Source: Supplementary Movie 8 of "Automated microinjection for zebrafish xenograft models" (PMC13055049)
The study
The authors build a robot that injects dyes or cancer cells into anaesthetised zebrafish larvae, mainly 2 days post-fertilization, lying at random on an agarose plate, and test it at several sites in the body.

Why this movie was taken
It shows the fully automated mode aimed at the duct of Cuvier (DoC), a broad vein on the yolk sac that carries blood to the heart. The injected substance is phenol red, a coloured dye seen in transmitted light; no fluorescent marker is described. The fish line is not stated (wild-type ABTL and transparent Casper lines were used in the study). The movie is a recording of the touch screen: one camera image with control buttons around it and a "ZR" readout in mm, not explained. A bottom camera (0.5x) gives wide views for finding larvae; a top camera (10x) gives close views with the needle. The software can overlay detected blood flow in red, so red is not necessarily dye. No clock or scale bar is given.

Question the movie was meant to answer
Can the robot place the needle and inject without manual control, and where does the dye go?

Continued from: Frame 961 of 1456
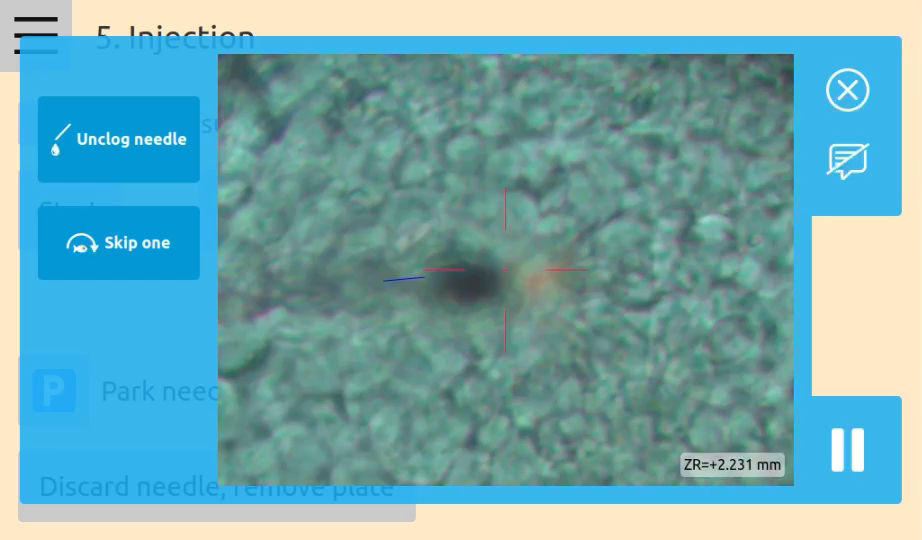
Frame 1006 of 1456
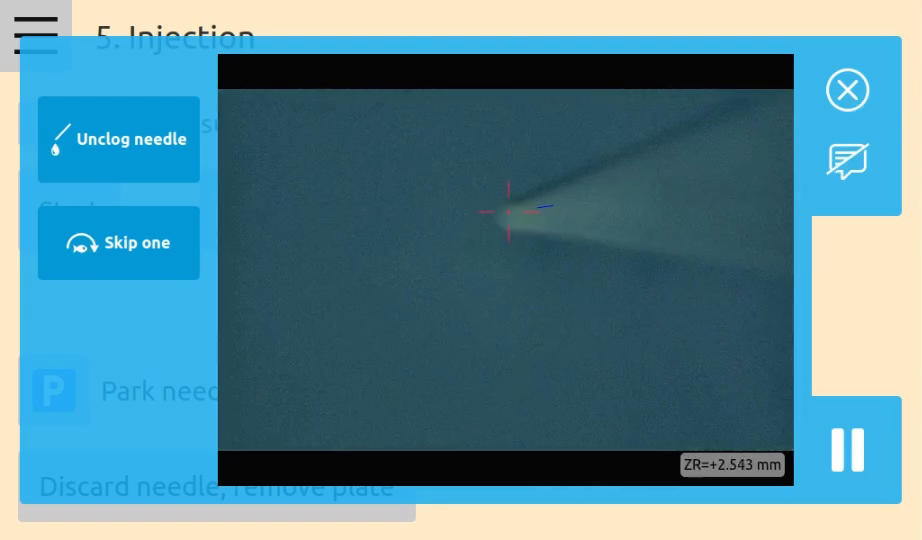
Phenol red now enters this larva and probably lies within the duct of Cuvier, where blood was already moving slowly. At first only the tip glows; then, while ZR holds at 2.340 mm, a rounded patch forms at the tip and a fan spreads quickly away from the trunk. Injection pressure probably drives this first spread. The fan resembles the trumpet-shaped band of drifting blood cells seen before injection, which favours the vein, although a false space beneath the skin is not excluded. Afterward the dyed area grows only by about a fifth, creeping outward and headward as the tip lifts (to 2.460 mm), and stops short of the heart-side margin. Slow flow here could explain that; no dye is seen in the heart or trunk. The yolk stays round.

The next tissue view is mirror-reversed, with the needle on the opposite side, so it is probably another larva, already injected in a part of the process not shown. Its dye extends obliquely tailward as a rounded lobe and keeps its place while the needle withdraws, which fits a local pool better than transport to the heart. The needle then hangs over bare background, with no larva visible.

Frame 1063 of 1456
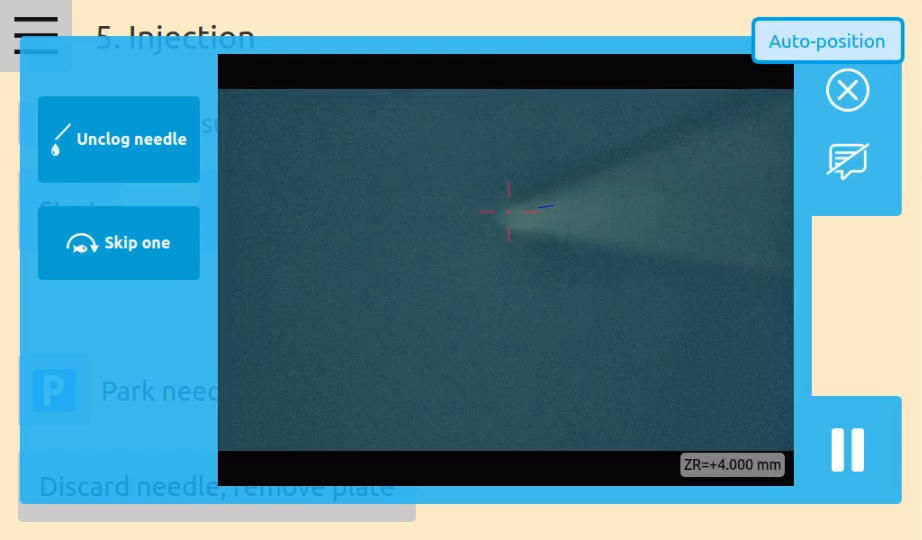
The larvae remain quiet between injections, so this interval tells us about their condition rather than where the dye goes. Several lie in separate liquid films, their tails straight and their rounded yolks in place. One whole larva can be followed across the plate by its teardrop-shaped film and a nearby crescent mark. Its yolk lies on the same side of the trunk as in the mirror-reversed animal just seen with dye, and the wide view returned to the injected larva after the first injection too, so this may be that animal. It keeps its posture as the plate carries it along, and so does the newly revealed larva beside it, which fits continued anaesthesia. Neither shows a collapsed yolk, although heartbeat, blood flow and dye are too fine to see.

Both yolks carry a small dark spot, as earlier larvae did before and after injection, so it is probably optical or anatomical rather than a dye deposit. One other larva has bright contours and a film that hugs its body, perhaps because its liquid is thinner; drying would threaten its skin and oxygen uptake, but is not shown.

ZR rises to 4.000 mm as "Auto-position" appears. The needle hangs over empty background and releases no plume, so no new injection has begun.

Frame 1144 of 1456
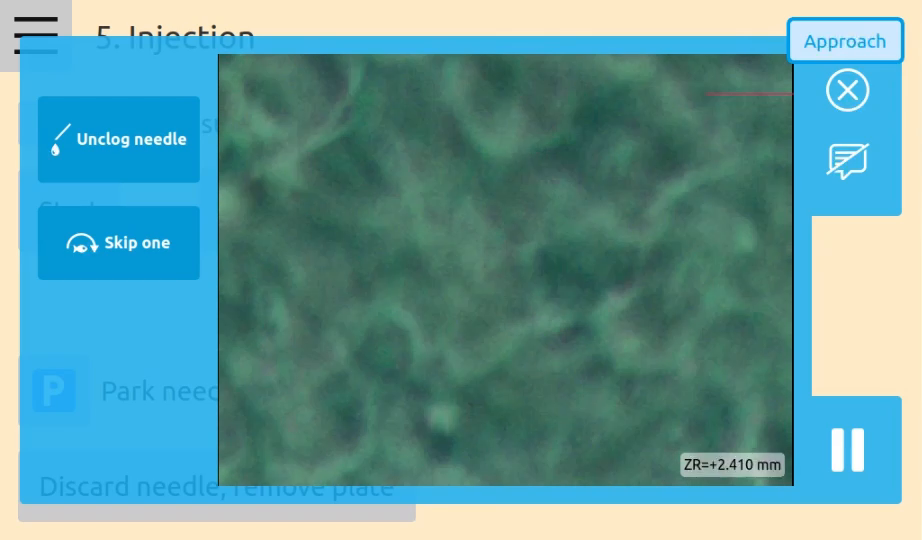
The larva's yolk surface probably remains intact and undisturbed as the third approach brings it into focus. While ZR falls from 4.000 to 2.410 mm, empty background gives way to a broad pale ring, then blur, and finally a tissue pattern. No dent, leak or dye pool is visible in this part of the yolk, so the larva is most likely uninjected.

Between the last two views, a crisp network with Y-shaped junctions fades, while a rounded compartment and several large loops keep their places. The tissue is therefore probably still while focus passes through different layers. The network could be borders of flat skin cells, which meet in such junctions, and the rounder outlines yolk globules beneath. Pressed-together globules could also form both patterns.

A small bright-and-dark body appears in the last view. It could be a strongly refracting granule; one late view cannot identify a blood cell or show flow in the duct.

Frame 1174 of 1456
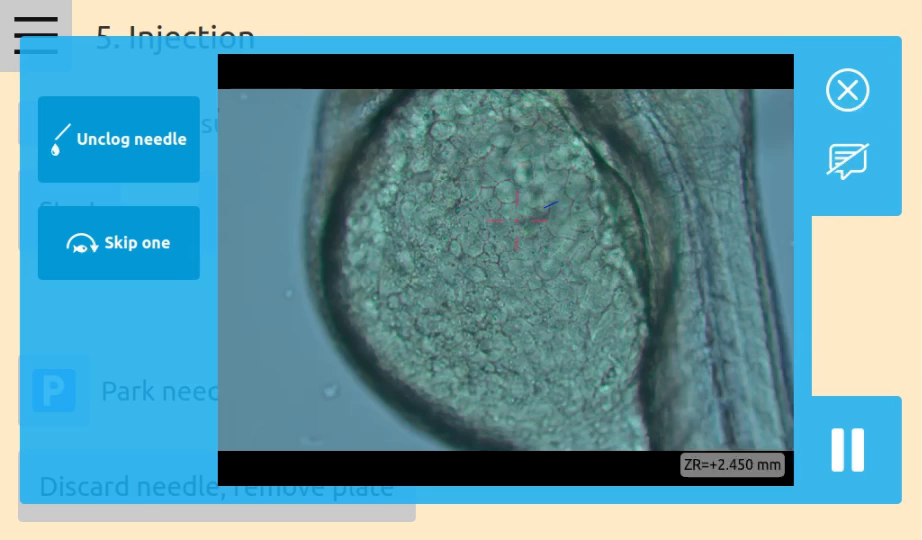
This larva's yolk is probably intact and uninjected. At ZR 2.410 mm the loops, the rounded compartment and the small bright-and-dark body all keep their places, but the whole close view is unchanging down to its fine grain, so it is probably a held picture. It therefore cannot show whether that body is a fixed refracting granule or a blood cell.

The wider view then shows tightly packed globules filling a smoothly rounded yolk, larger toward the head and near the target, finer elsewhere. Their polygonal outlines suggest that the loops were mostly globule borders, though skin-cell outlines may be superimposed. No dye pool, dent or leak is seen.

A thin layer of tissue separates from the yolk's dark margin toward the head, on the side away from the trunk. It probably includes skin, and perhaps the duct of Cuvier or the edge of the heart cavity, but one view cannot show flow or beating. Blurred globules beside the target may lie under the out-of-focus needle.

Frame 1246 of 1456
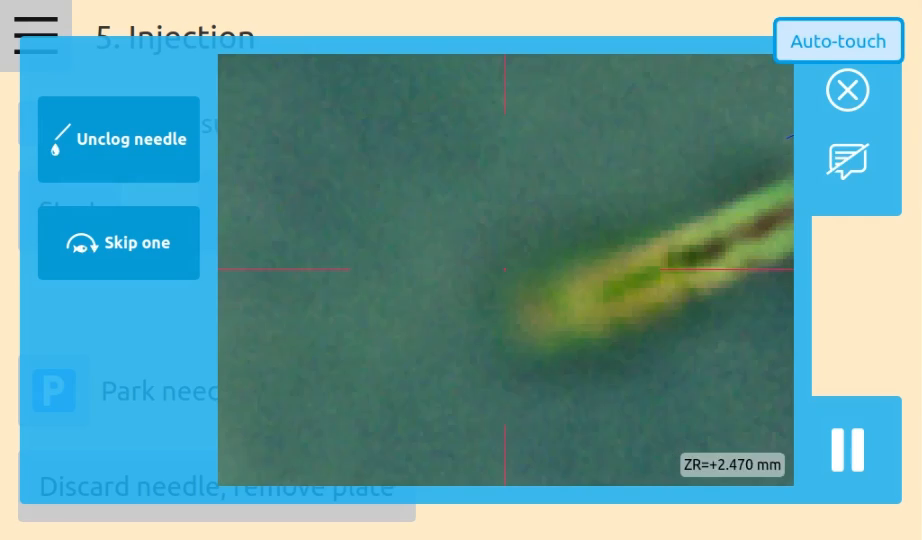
The larva's heart is probably beating and its blood flowing through the duct of Cuvier, while the yolk bears no visible load and looks uninjected. At a steady ZR of 2.450 mm, the globule borders and trunk bands hold their places, but fine granules flicker in a band that arches across the yolk's head side from the trunk and widens toward the far margin. This is the same course as the blood stream in the two earlier animals, here running headward of the target. A channel along the border of yolk and trunk flickers too, so it probably also carries blood.

The thin layer on the yolk's head side moves the most. It and the yolk edge beneath it jerk repeatedly in and out, as expected of the wall around a beating heart tugging on its surroundings. The layer is therefore likely the edge of the heart cavity, with skin over it; the views are too widely spaced to give a reliable rate.

When contrast rises abruptly, all of this motion stops together and the picture appears held, so the later stillness is not cardiac arrest. "Auto-touch" then announces the search for contact, and the needle appears at 2.470 mm over featureless blur. Its dark core is uneven, perhaps dye, refraction or residue. No plume leaves the tip, so no dye has yet tested this circulation.

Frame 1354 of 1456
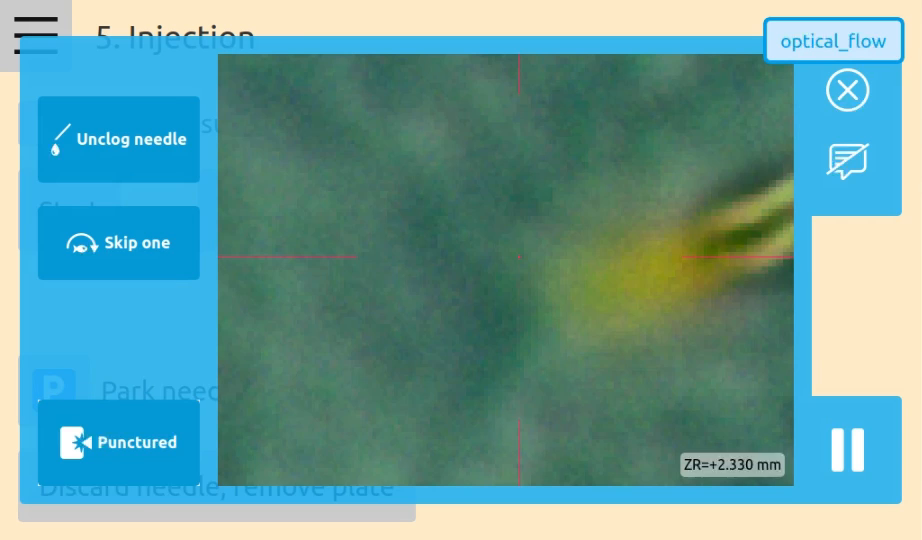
The larva's surface, or the liquid film over it, has probably just met the needle, but puncture is not shown. As ZR falls from 2.470 to 2.330 mm, soft light and dark patches, probably out-of-focus yolk, emerge gradually while the needle keeps its form. Then, at the same ZR, the tip abruptly loses its outline inside a diffuse glow, and "optical_flow" and the "Punctured" option appear.

Such a sudden change could arise when the tip enters the film: liquid wets the glass, reduces its refractive contrast, and lets a little phenol red seep out. Refocusing or a needle movement could also blur the tip, since the framing shifts slightly. No dent or sideways drag in the tissue shows that skin is bearing load.

The glow stays around the tip without a directed stream, so any dye is probably outside the circulation. It also makes a small leak before injection a stronger alternative for the tip glow in the earlier animals, which I attributed mainly to refraction or dye still inside the needle.

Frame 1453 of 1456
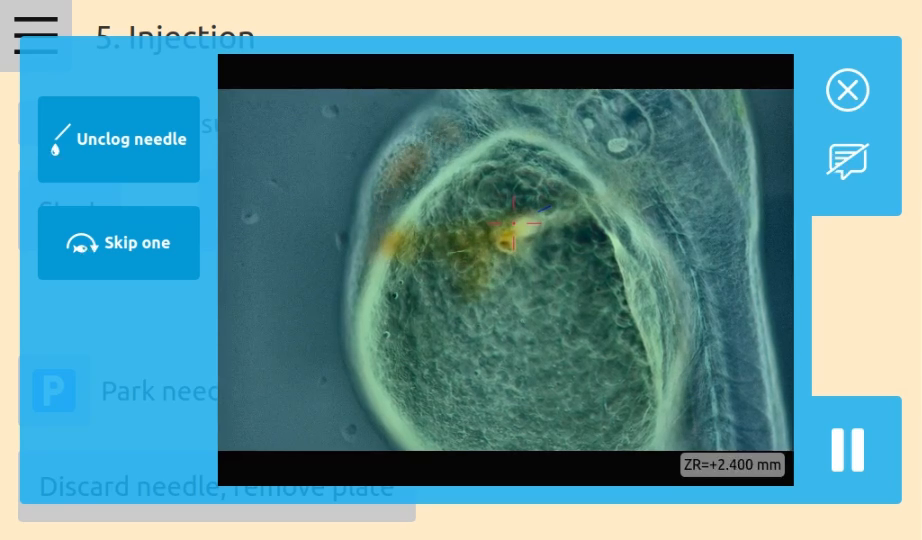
The larva's skin gives way, and phenol red enters what is probably the duct of Cuvier and reaches the heart's inflow side. As ZR falls from 2.249 to 2.191 mm, the dark patch lengthens and slides past the target, fitting a stretched dent. It shows little recoil as "optical_flow" and "Punctured" vanish, so the dye is better evidence of puncture.

The heart is beating when the view widens. Beyond the yolk margin, two blood-tinted patches, probably atrium and ventricle, swap prominence before any dye has spread, as if filling in turn. Their tint is therefore blood, not phenol red. Dye then fans over the yolk away from the trunk, at a steady ZR of 2.280 mm. It crosses to the far margin next to the lower chamber, where the vein should enter the heart, and builds up there as the needle rises to 2.400 mm. This follows the course of blood flow seen before injection. A tailward lobe may be spread within the broad vein or leakage beneath the skin; in other work, this vein begins as an open-ended tube that an endothelial sheet connects to the heart only by about 50 hours (PMC13404086).

The chambers gain no clear dye and change little in the last views, whether from timing or a slow display. No dye is seen in the trunk, so wider circulation remains unproven.

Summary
A zebrafish larva's heart drives blood through the body and draws it back across the yolk through the ducts of Cuvier. Dye placed in a duct should therefore move to the heart; misplaced dye should stay pooled. The larvae, probably anaesthetised, lie still throughout, without visible struggle. The movie has no clock, so times are frame numbers.

In all three targeted larvae, blood cells move before injection in a band that leaves the trunk and widens across the yolk (145-190, 703-745, 1177-1222). The heart-side margin also pulses in the first and third. The first larva's surface appears to dent and give way between 319 and 430; dye then fans along that course to the margin (442-460). The second, with slower flow, is probably punctured by 961; its dye creeps outward but stops mid-yolk (976-985). A mirror-reversed larva, injected off screen, also carries dye (988-997). The third shows dye from 1441, reaching the margin beside two beating chambers by 1453. The yolks stay round without visible rupture, and no dye is seen in the trunk.

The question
The movie answers this largely. Needle placement and injection are well supported: "Auto-touch" and "optical_flow" precede dye release in three targeted larvae. Still, a screen recording cannot exclude unseen touches, including on the "Punctured" button.

The dye spreads in a shallow layer that resembles the stream of blood cells seen beforehand. In the first and third larvae it reaches the heart-side margin, so entry into the duct is likely. In the second it stays mid-yolk, where blood was already creeping, so slow flow is a good explanation and a pocket beneath the skin is not excluded. No frame clearly shows dye inside a heart chamber or circulating, and follow-up is short. Several close or high-contrast views are held pictures, so their stillness says nothing about flow.

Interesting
First, dye spread seems to follow blood speed: quick flow goes with margin-reaching fans, slow flow with a patch that stalls. I am moderately sure for the first two larvae; three animals cannot prove it. Measuring cell speed in the duct just before injection, then dye clearance, would test it.

Second, dye forms a tailward lobe in the mirror-reversed and third larvae. At about 2 days this vein is still being enclosed: it begins open-ended and joins the heart as an endothelial sheet closes by about 50 hours (PMC13404086). Dye may spread beyond the main stream in an unfinished vein, or leak beneath the skin. Confidence is low; fluorescent dextran in larvae with labelled vessels would distinguish these.

Third, the surface seems to stretch before yielding, with clear recoil in the first two larvae but little in the third. Skin tension or tip depth may differ. Confidence is moderate, because focus also changes; side-view imaging of membrane-labelled skin would test it.

